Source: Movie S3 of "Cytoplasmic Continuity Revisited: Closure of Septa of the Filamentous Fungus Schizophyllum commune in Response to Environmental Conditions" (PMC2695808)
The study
Hyphae of this basidiomycete are divided into compartments by septa, cross-walls with a central pore. The authors disrupt single compartments of living hyphae with laser pulses, within 30 µm of a septum, and film the adjacent compartment to assess the state of the septum.

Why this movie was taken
It is one of six example movies of the laser-dissection assay. Strain 4-8 was generally grown at 25°C in a thin layer of solidified minimal medium in a glass-bottom dish, usually with glucose and overlaid with liquid medium; the exact medium, treatment and septum number for this movie are not stated. Single-panel light microscopy on a PALM CombiSystem, with no fluorescent marker described. The dot (blue, ringed in green, tagged with a yellow "4") is a software overlay; in the paper's figure such dots represent the laser position. The meaning of "4" is not given. Scale bar 30 µm. Frame interval and duration are not stated, and many frames are repeats.

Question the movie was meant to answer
When one compartment is cut, does cytoplasm of the adjacent compartment move through the septum, and if so, how much and for how long?

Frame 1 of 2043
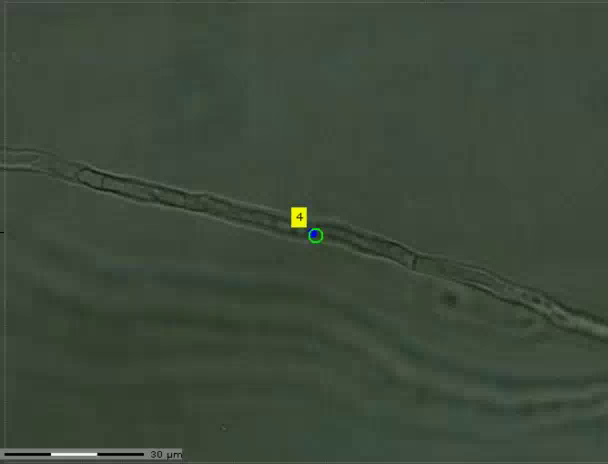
This is a single living hypha of *Schizophyllum commune*, a turgid walled tube divided into compartments that may share cytoplasm. A cross-wall spans the tube about 20 µm from the laser mark, toward the granular end of the hypha, and is probably the septum under test. A second transverse line lies nearly 50 µm away on the other side and may be another septum, or the edge of a vacuole.

In basidiomycetes generally, such a septum has a dolipore, a narrow central channel with a swollen rim, covered on both faces by an ER-derived septal pore cap. An open pore passes cytoplasm and even organelles, while a plugged pore isolates a compartment. The pore is too small to see here, so its state must be inferred from flow. Puncturing the marked compartment should release its turgor. If the pore is open, the pressurised neighbour should push cytoplasm through toward the wound, until it is plugged or the pressure is spent. If it is already closed, the neighbour should stay put.

For now the hypha looks intact: the side walls are continuous, the septum is straight, and no contents spill at the mark. Beyond the septum, the neighbour holds dark granules and rounded outlines, probably vacuoles, which can serve as natural flow tracers. One still frame cannot show whether the pore is open.

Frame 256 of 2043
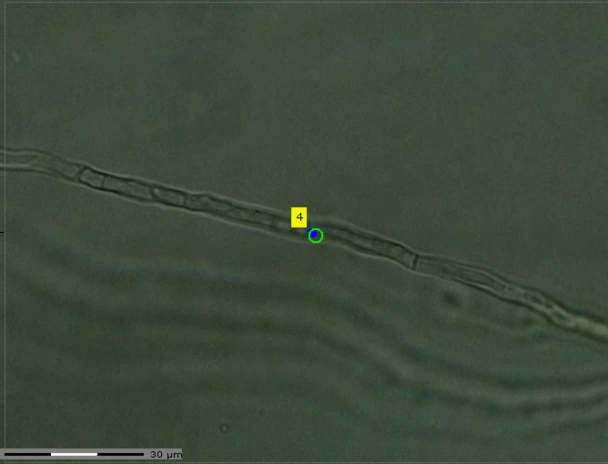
The hypha still behaves as an intact, pressurised cell, with no sign yet that the marked compartment has been breached. Its side walls stay continuous and parallel, nothing spills into the medium at the laser mark, and the septum toward the granular end stays straight, with no bulge to suggest a pressure difference across it.

Inside, the marked compartment holds a row of large, clear-bodied outlines, probably vacuoles. Their edges barely move along the tube, although a lens-shaped profile has become more distinct by the end; the first frame was too compressed to compare finely. Beyond the septum, the neighbour's dark granules shift and change focus slightly, without a sustained run toward the septum. This probably reflects ordinary organelle motility or Brownian jostling rather than bulk flow.

This is therefore a baseline. Without a pressure drop, even an open pore need not carry visible flow, so the quiet neighbour does not show that the septum is closed.

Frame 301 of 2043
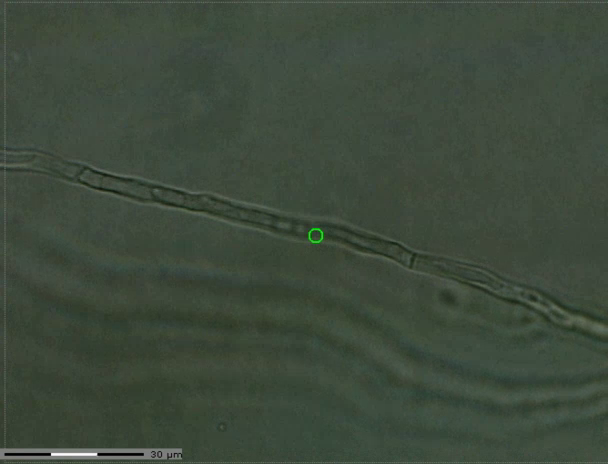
The marked compartment is still intact and pressurised, and its contents have not rearranged in any way that can be separated from a field jog. Its walls remain continuous beside the laser mark, nothing spills out, and the tube has not collapsed. Small pale bodies, probably vacuoles or vesicles, now show in the tube beside the mark, on the side away from the tested septum, but they lie where the laser label had covered the hypha. Their visible edges were already there before the label vanished, so they are neither new organelles nor a sign of early damage.

At the compartment's far end, an inner transverse edge fades in the last frame while the line beyond it remains. The view shifts slightly at the same moment, so this is more likely a focus change than the loss of a vacuole boundary. The remaining line could be a septum or the end of another vacuole.

Past the tested septum, the neighbour's granules look sharper without streaming toward it, and the septum moves only with the whole field. Pore state remains untested.

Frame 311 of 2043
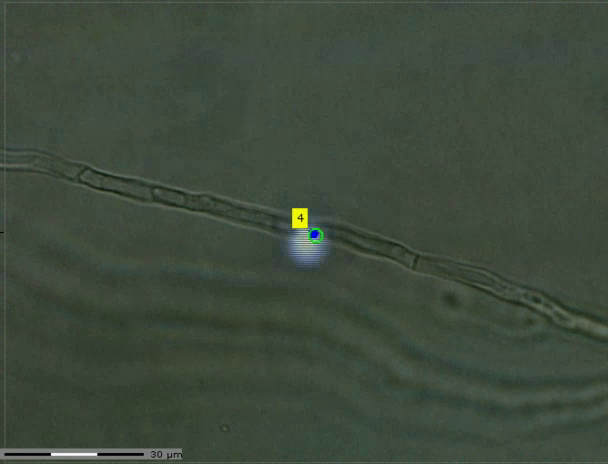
The laser pulse now reaches the hypha. A bright flash, probably scattered laser light or emission from the damage site, overlaps the side wall at the mark, about 20 µm from the tested septum. This starts the test, but a breach is not yet demonstrated: the glare hides the wall at that spot, the tube has not visibly collapsed on either side, and no cytoplasm is seen escaping.

Up to the flash, the vacuole-like outlines along the marked compartment keep their places. The inner edge that faded near its far end is visible again once the field settles, so it had only passed out of focus. The compartment therefore goes into the cut full and at rest.

The tested septum stays straight, and the neighbour's granules and long clear profile also keep their places. Pressure may not yet have dropped, so this stillness says nothing about whether the pore is open.

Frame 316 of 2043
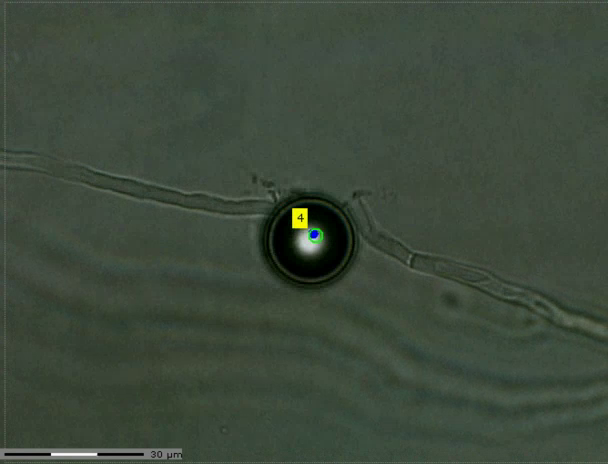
The laser has now breached the compartment and cut the hypha in two, so its turgor must be lost. Two bent stumps flank the mark, and dark scraps, probably wall fragments and expelled cytoplasm, lie in the medium beside the broken ends. The round body between them, about 20 µm across, is probably a gas bubble from laser heating rather than a cell product. Its expansion may have pushed the stumps apart.

In the stump away from the tested septum, the vacuole outlines and the far transverse line have disappeared and the tube looks slightly slimmer, consistent with rapid emptying, although focus also changed. That weakens my earlier reading of that line as a septum.

The tested septum survives, spanning the tube as a brighter line, perhaps bowed slightly toward the wound. Beyond it, the neighbour remains filled, but its clear profile has become more lens-shaped and its granules fainter. Cytoplasm may have begun to shift, but tilt or defocus could produce the same change, so flow through the pore is not yet shown.

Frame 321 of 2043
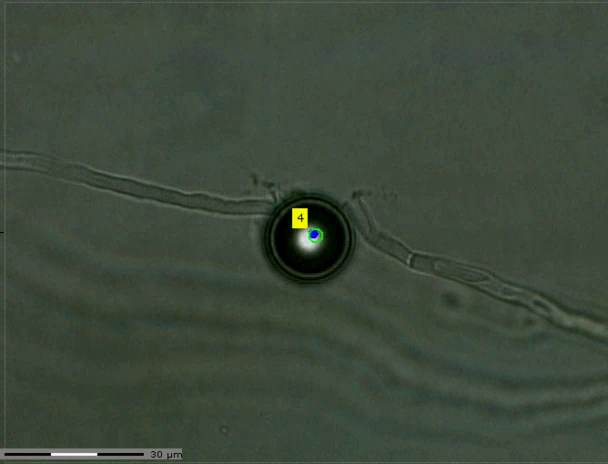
The neighbouring compartment appears to be holding its contents, although the cut compartment now gives it an open route to the medium. Past the tested septum, its lens-shaped clear profile and fainter granules keep their places. No new material appears in the stump between septum and wound, and the debris at the broken ends does not visibly grow. Any shift of cytoplasm during the burst has therefore not continued as obvious bulk flow. This favours a pore that was closed or quickly plugged, but the interval is short, some frames may be repeats, and slow seepage would be hard to see.

The septum remains intact, perhaps still bowed slightly toward the wound. That would fit a neighbour that has kept its turgor, but the curvature is near the limit of what can be resolved.

The only clear change is that the round body between the stumps shrinks slightly, supporting a gas bubble dissolving into the medium. The stumps stay put as it shrinks, so the break does not spring closed.

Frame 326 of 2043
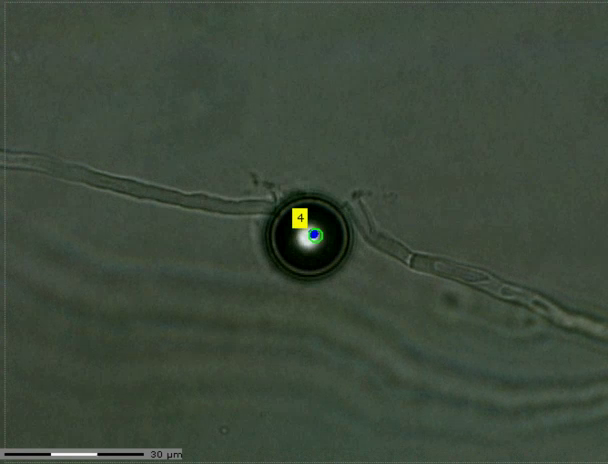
The neighbouring compartment is not completely still: its vacuole-like outlines have been reshaped behind the tested septum. The long, lens-shaped profile now ends more distinctly, perhaps slightly nearer the septum, and smaller oval outlines stand out separately behind it. If the pore is leaking, cytoplasm draining toward the wound could draw these bodies forward and deform them. Vacuoles could also be changing shape on their own or settling into focus after the shock, and the displacement is too small to choose between these.

My previous reading of a pore closed or quickly plugged therefore deserves less confidence. Still, any flow must be modest: the stump between septum and wound gains no recognisable vacuoles or granules, the debris at its broken end does not clearly grow, and the neighbour does not visibly collapse. The septum still spans the tube, with no rupture visible.

The bubble shrinks a little further, while the cut stumps stay apart.

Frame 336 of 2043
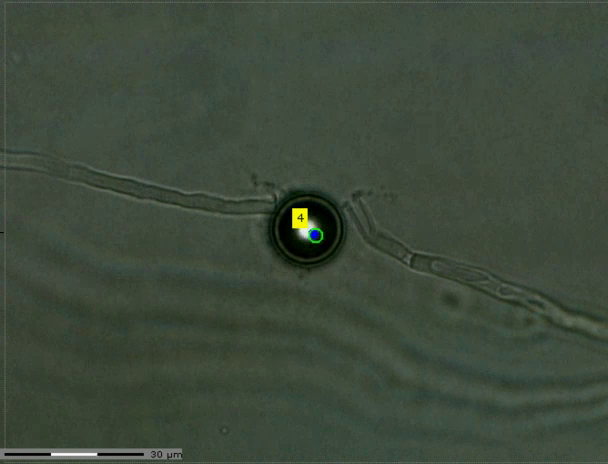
The neighbouring compartment now gives better evidence of cytoplasm moving toward the wound, though by only a small amount. The lens-shaped profile's blunt end and the small oval outlines behind it, probably vacuoles, each move less than about 0.5 µm toward the septum, continuing a drift that began after the cut, while the septum stays in place. A shared drift of several bodies is hard to explain by drift of the whole field or by one vacuole changing shape. An open or leaky pore would draw the contents this way as turgor drives cytoplasm into the cut compartment.

No vacuole appears beyond the cross-wall, but the pale patch on the septum's wound-facing side is slightly longer, about 2 µm. It could be extruded material or a tilted septal edge.

The far stump behaves quite differently. Faint dark granules in it run about 7 µm toward its broken end in these ten frames, so that half of the hypha is already streaming. The near stump's end appears open as the gas bubble shrinks, with no wall reclosure and no plume.

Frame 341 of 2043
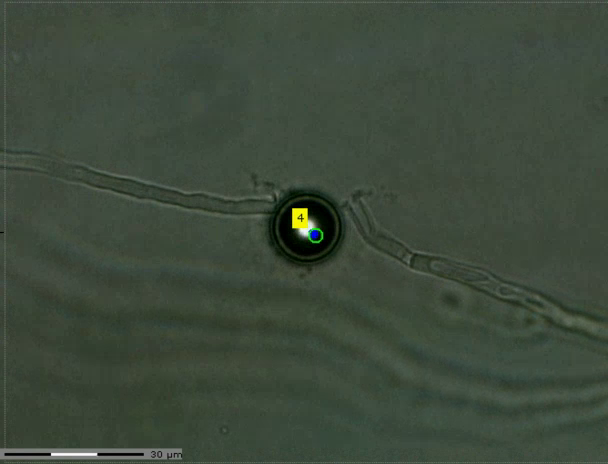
The neighbouring compartment is probably leaking a little cytoplasm through the septum, and the evidence is now on the wound-facing side of the cross-wall. The pale patch there ends at a faint dark boundary just over 2 µm from the septum, having lengthened steadily by about half a micrometre since the cut, while the septum itself stays in place. Material squeezed through a partly open pore by the neighbour's remaining turgor would build up in this way, which makes a tilted septal edge a less likely explanation than before. A swelling pore cap or a plug forming at the pore could look similar, and each step is close to the resolution limit.

The transfer remains slow. Behind the septum, the lens-shaped profile keeps its blunt end about 4.5 µm from the cross-wall, and the small vacuole-like outlines shift only slightly. The near stump gains no recognisable organelles, and its open end releases no visible plume. The neighbour has not collapsed, so the pore is restricting flow rather than passing it freely.

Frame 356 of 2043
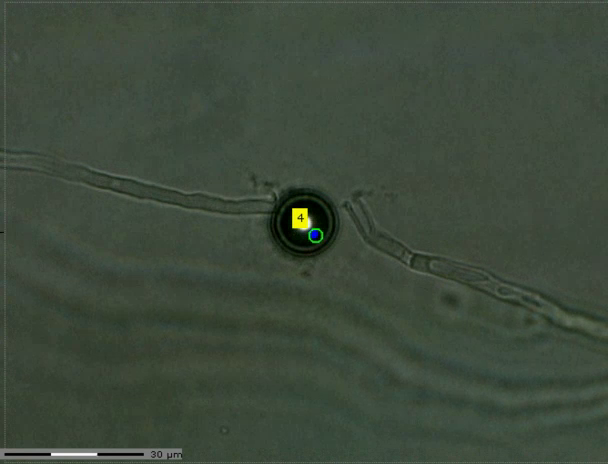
The slow movement across the tested septum continues. The pale material on the wound-facing side lengthens by a further 0.3 to 0.4 µm, to about 2.5 µm, and behind the septum the lens-shaped profile comes about the same distance closer, leaving roughly 4 µm of grey cytoplasm in front of it. Gain on one side and approach on the other fit a thin leak through the pore better than vacuole remodelling alone, although a swelling plug plus independent vacuole movement could imitate it. The neighbour keeps its width, so the pore still limits the flow strongly.

The far stump is streaming far faster. A small pale body, probably a vacuole, appears deep in that tube and runs about 7 µm toward the broken end while the walls stay in place. Its speed, about half a micrometre per frame, is more than ten times that of the boundary at the tested septum.

The gas bubble shrinks to about 15 µm and exposes more of the near stump's splayed walls, which do not spring back together.

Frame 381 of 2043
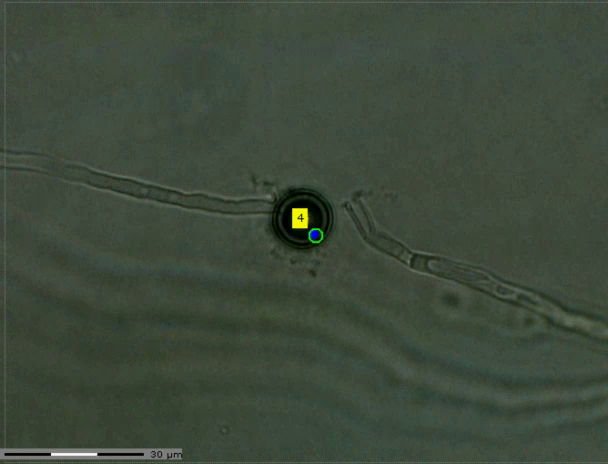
The two halves of the hypha now differ clearly. In the far stump a stream of contents is running to the wound: the small pale body travels about 10 µm further toward the broken end, and a second follows close behind at the same speed. Bodies moving together, one way, with the walls still, are being carried by bulk flow rather than jostled. They set out from the place where the far transverse line stood before the cut, which fits that line having been a vacuole edge.

At the tested septum, movement is much slower but has not stopped. The pale material on the wound-facing side reaches about 3 µm, and the lens-shaped profile's blunt end comes to just under 4 µm from the cross-wall, with the smaller vacuole-like outlines farther back drifting the same way. That supports a slight leak past a strongly restricted pore, with plug swelling and vacuole remodelling as alternatives.

The gas bubble shrinks from about 15 to 14 µm, and fine scraps appear along its edge. They are probably remains of the burst, though outflow from the far stump behind the bubble could add to them.

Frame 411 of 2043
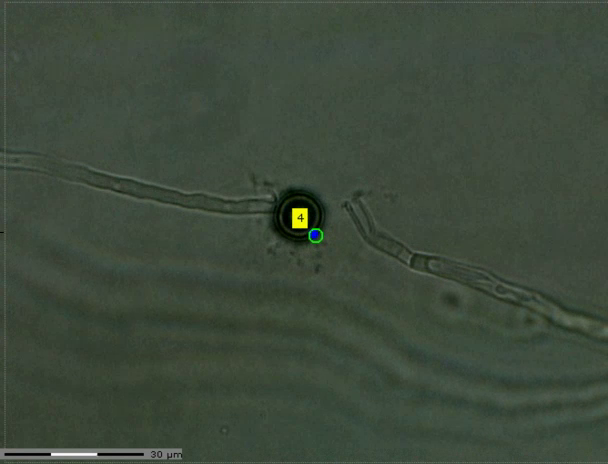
The far stump keeps streaming toward the wound. The two pale bodies, probably vacuoles, run a further 15 µm or more and near the broken end, and another has entered from deeper in the tube. Each follows the same course at about half a micrometre per frame, so the whole cytoplasmic column is probably sliding along the tube. Because an opened compartment has lost its own turgor, pressure must be supplied from behind, perhaps by a neighbouring compartment beyond the field pushing through an open septum.

Behind the tested septum the contents have stopped approaching. The lens-shaped profile's blunt end, which had come about 1.5 µm closer since the cut, now stands just under 4 µm from the cross-wall. On the wound-facing side the pale material still lengthens, slowly, to a little over 3 µm. The pore may be nearly plugged, or the remaining growth may be swelling of the extruded material itself.

The bubble shrinks to about 12 µm and the stumps remain apart.

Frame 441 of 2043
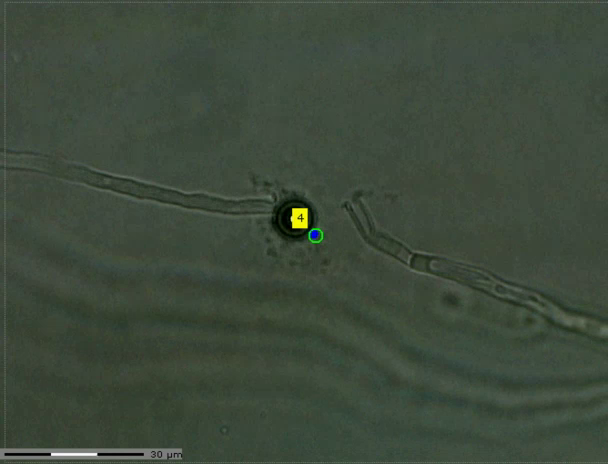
The far stump is still emptying toward the wound. The first pale bodies reach the broken end and pass out of view behind the bubble, the next one runs about 10 µm along the tube, and another starts in from farther back. A train of bodies arriving at steady speed means the supply behind them is sustained, so this is more than the residue of the cut compartment settling. The bubble, now about 10 µm across, still touches that broken end and could hide the outflow itself.

At the tested septum there is no such train. The pale material on the wound-facing side creeps out to between 3.5 and 4 µm, but behind the cross-wall the lens-shaped profile now backs away slightly instead of following, and the grey cytoplasm in front of it lengthens a little. A leak alone should draw that vacuole forward. Either cytoplasm slips past it from behind, or the vacuole is shrinking and the pale material is swelling without much help from flow. The elongated outlines farther back keep their places.

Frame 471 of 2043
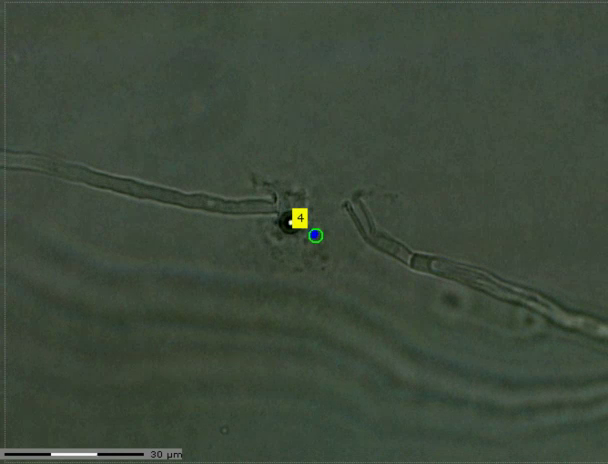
The far stump's stream continues at full strength. Another small pale body, probably a vacuole, runs roughly 20 µm along the tube in about 30 frames while the walls stay in place, one of a series that has followed the same course. Such repeated, one-way runs at one speed fit bulk flow far better than jostling or transport of single organelles, so something behind them is still supplying pressure.

The bubble shrinks to about 5 µm and uncovers that stump's broken end, which looks unsealed. Fine grains are more distinct in the medium nearby. Some are probably escaping cytoplasm, although the receding bubble may also reveal old debris.

The compartment behind the tested septum behaves differently. Its lens-shaped profile, 4 to 4.5 µm from the cross-wall, does not advance, and a smaller oval outline farther back vanishes abruptly, perhaps by fusing or moving out of focus. The pale material on the wound-facing side reaches about 4 µm, still advancing but slowly. This septum is passing very little, if anything.

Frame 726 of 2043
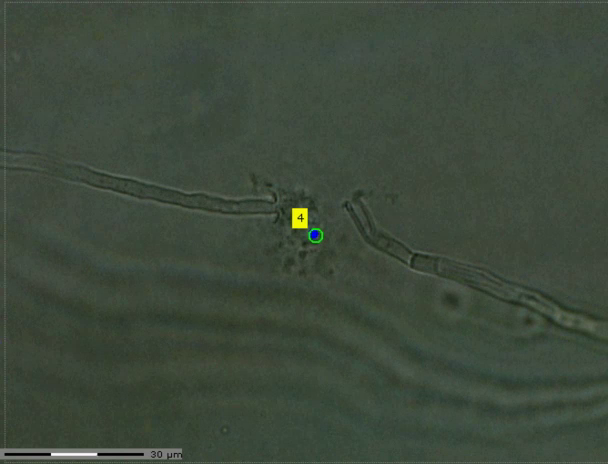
The far stump goes on emptying, then slows markedly. Many bodies pass down the tube, among them a clear vacuole about 5 µm long that nearly fills its width and glides intact from the edge of the field to the wound in about 130 frames. It crosses the place of the old transverse line without pausing, so no septum lies there. In septate fungi generally, septal pores are only 50 to 500 nm wide (PMC7138781), so this vacuole probably came from the cut compartment itself. A pressurised neighbour beyond the field could still be pushing it. By the end most bodies move less than half as fast, so pressure is falling or a pore behind is closing. Dark grains in the medium below the wound become denser after the bubble has gone, consistent with fresh outflow.

At the tested septum, the pale material's boundary creeps to about 6 µm from the cross-wall and stops there by about frame 660. Behind it, the vacuole's front backs off to about 6 µm and also settles. Any leak here was slight and has ended, or the pale material was only swelling. Neither broken end visibly recloses.

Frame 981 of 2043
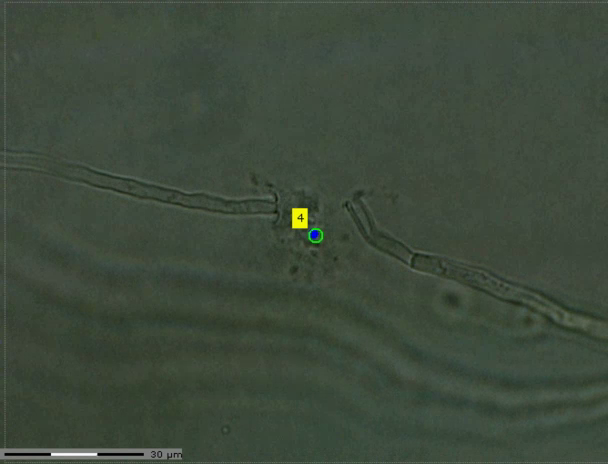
The far stump is still draining, but much more slowly. Several dark granules and short outlines creep the same way along its tube, some by 20 µm or more, at only about 0.1 µm per frame, roughly a fifth of the earlier speed. Their order and spacing are largely kept, so this is still bulk flow. Either the pressure behind is nearly spent or a septum beyond the field is becoming plugged. The grains in the medium thin out as supply falls.

The compartment behind the tested septum reorganises without emptying. Its long, clear profile, probably a vacuole, loses its smooth edges, and small dark granules and short outlines fill much of that stretch, as if the vacuole were fragmenting or granular cytoplasm were settling around it. None passes closer than about 5 µm to the cross-wall. On the wound-facing side, the boundary of the pale material stays put and then fades by about frame 900. A faint inclusion farther along that stump drifts a few micrometres toward its open mouth, perhaps residual material working out. The septum itself is passing nothing that can be recognised.

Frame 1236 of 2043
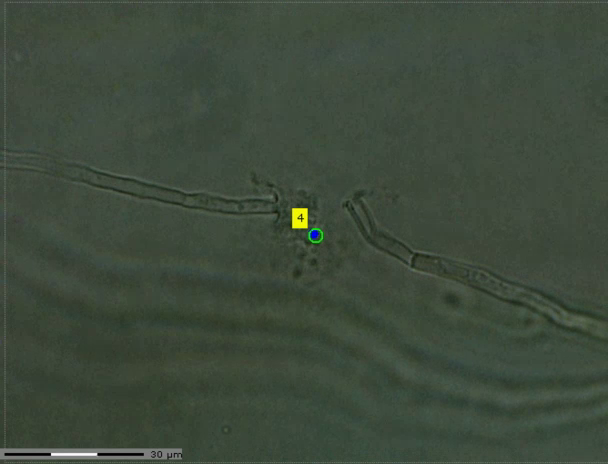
The far stump's outflow now comes to a halt. Its granules and short outlines keep creeping toward the wound, quicken briefly to about 0.2 µm per frame after frame 1050, then stop within the tube by about 1120, some 6 to 14 µm short of the open mouth. A granule deeper in the tube drifts on for another few micrometres and stops by about 1200. Pressure may be spent, a septum beyond the field may have closed, or the gathered organelles may have jammed the tube. Near the end a small clear body, probably a vacuole, appears just behind the stalled group. No seal is evident at the mouth, and grains outside persist and regroup, so old debris can linger without fresh supply.

The compartment behind the tested septum keeps remodelling without emptying. Its scattered dark granules give way partly to small rounded and oval outlines, probably vacuoles, so the granular filling was not the start of an advance toward the pore. The septum holds its place, the compartment keeps its contents, and the stump beyond remains largely clear. This persistent retention supports an effectively closed pore.

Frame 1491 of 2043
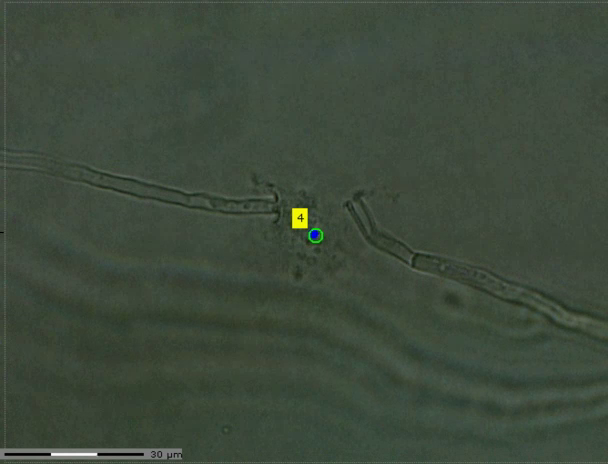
The far stump's contents stay stalled just inside its open end. A round body a few micrometres from the mouth, probably a vacuole or other organelle, shifts only a micrometre or two, and the group behind it creeps forward by a similar small amount. No stream of bodies passes them, so bulk outflow has effectively stopped. Behind the group, the clear body, probably a vacuole, lengthens from about 2 to more than 4 µm along the tube. It may be swelling or fusing with others, and its growth could nudge the group forward. The stalled organelles may themselves be obstructing the tube, or the pressure may be spent. Grains outside the mouth thin and rearrange, as expected without fresh supply, and no wall seal can be seen.

The tested septum holds its place and its neighbour keeps its contents. Small outlines there reshape without advancing as a group, and the stump beyond gains no comparable contents, so retention still fits an effectively closed pore.

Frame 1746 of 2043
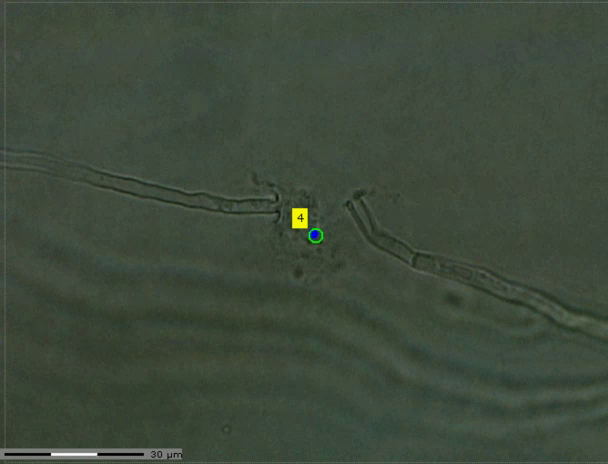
The far stump releases one brief pulse after a long standstill. At about frame 1660 the clear body behind the stalled group, probably a vacuole, disappears suddenly, and the group lurches forward slightly. A single dark granule then runs some 17 µm down the tube in about 25 frames, nearly as fast as in the first stream, and stops against the group. The vacuole may have burst or moved on, briefly opening a partly blocked tube to pressure left behind it. That would make clogging by gathered organelles a better explanation of the halt than spent pressure alone. Afterwards the contents are still again and the rounded bodies near the mouth become fainter and grainier. No exit from the mouth is seen.

The compartment behind the tested septum goes on reorganising its vacuoles rather than draining. Its scattered outlines give way to a smoother oval profile, about 5 µm long and nearly 9 µm from the cross-wall, with a smaller fold ahead of it. Neither is drawn to the pore, the grey zone persists, and the stump beyond gains no comparable contents, so retention still points to an effectively closed pore.

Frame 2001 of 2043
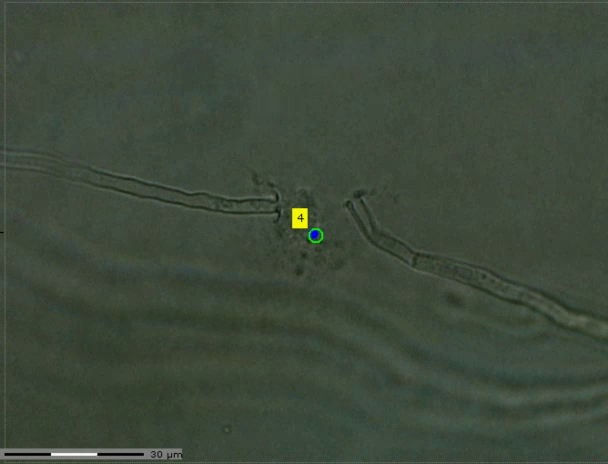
The compartment behind the tested septum is still retaining its cytoplasm late in the recording, and its organelles remain mobile. Small dark granules appear and regroup around the elongated, probably vacuolar profile, which itself stays nearly 9 µm from the cross-wall. Granules neither run toward the pore nor pile up against it, the septum holds its place, and the compartment keeps its contents. Shuffling without net advance suggests a living compartment behind an effectively closed pore. When the pore closed is not directly visible, but no movement through it has been recognisable for most of the recording.

In the far stump, rounded bodies, probably vacuoles, are again distinct just inside the open mouth, so their earlier fading need not mean expulsion. Deeper in the tube, a few faint granules creep several micrometres or more toward the wound at less than 0.1 µm per frame. A trickle therefore probably persists past the gathered bodies, far weaker than the early stream. Scattered grains persist outside, but no plume connects them to the mouth.

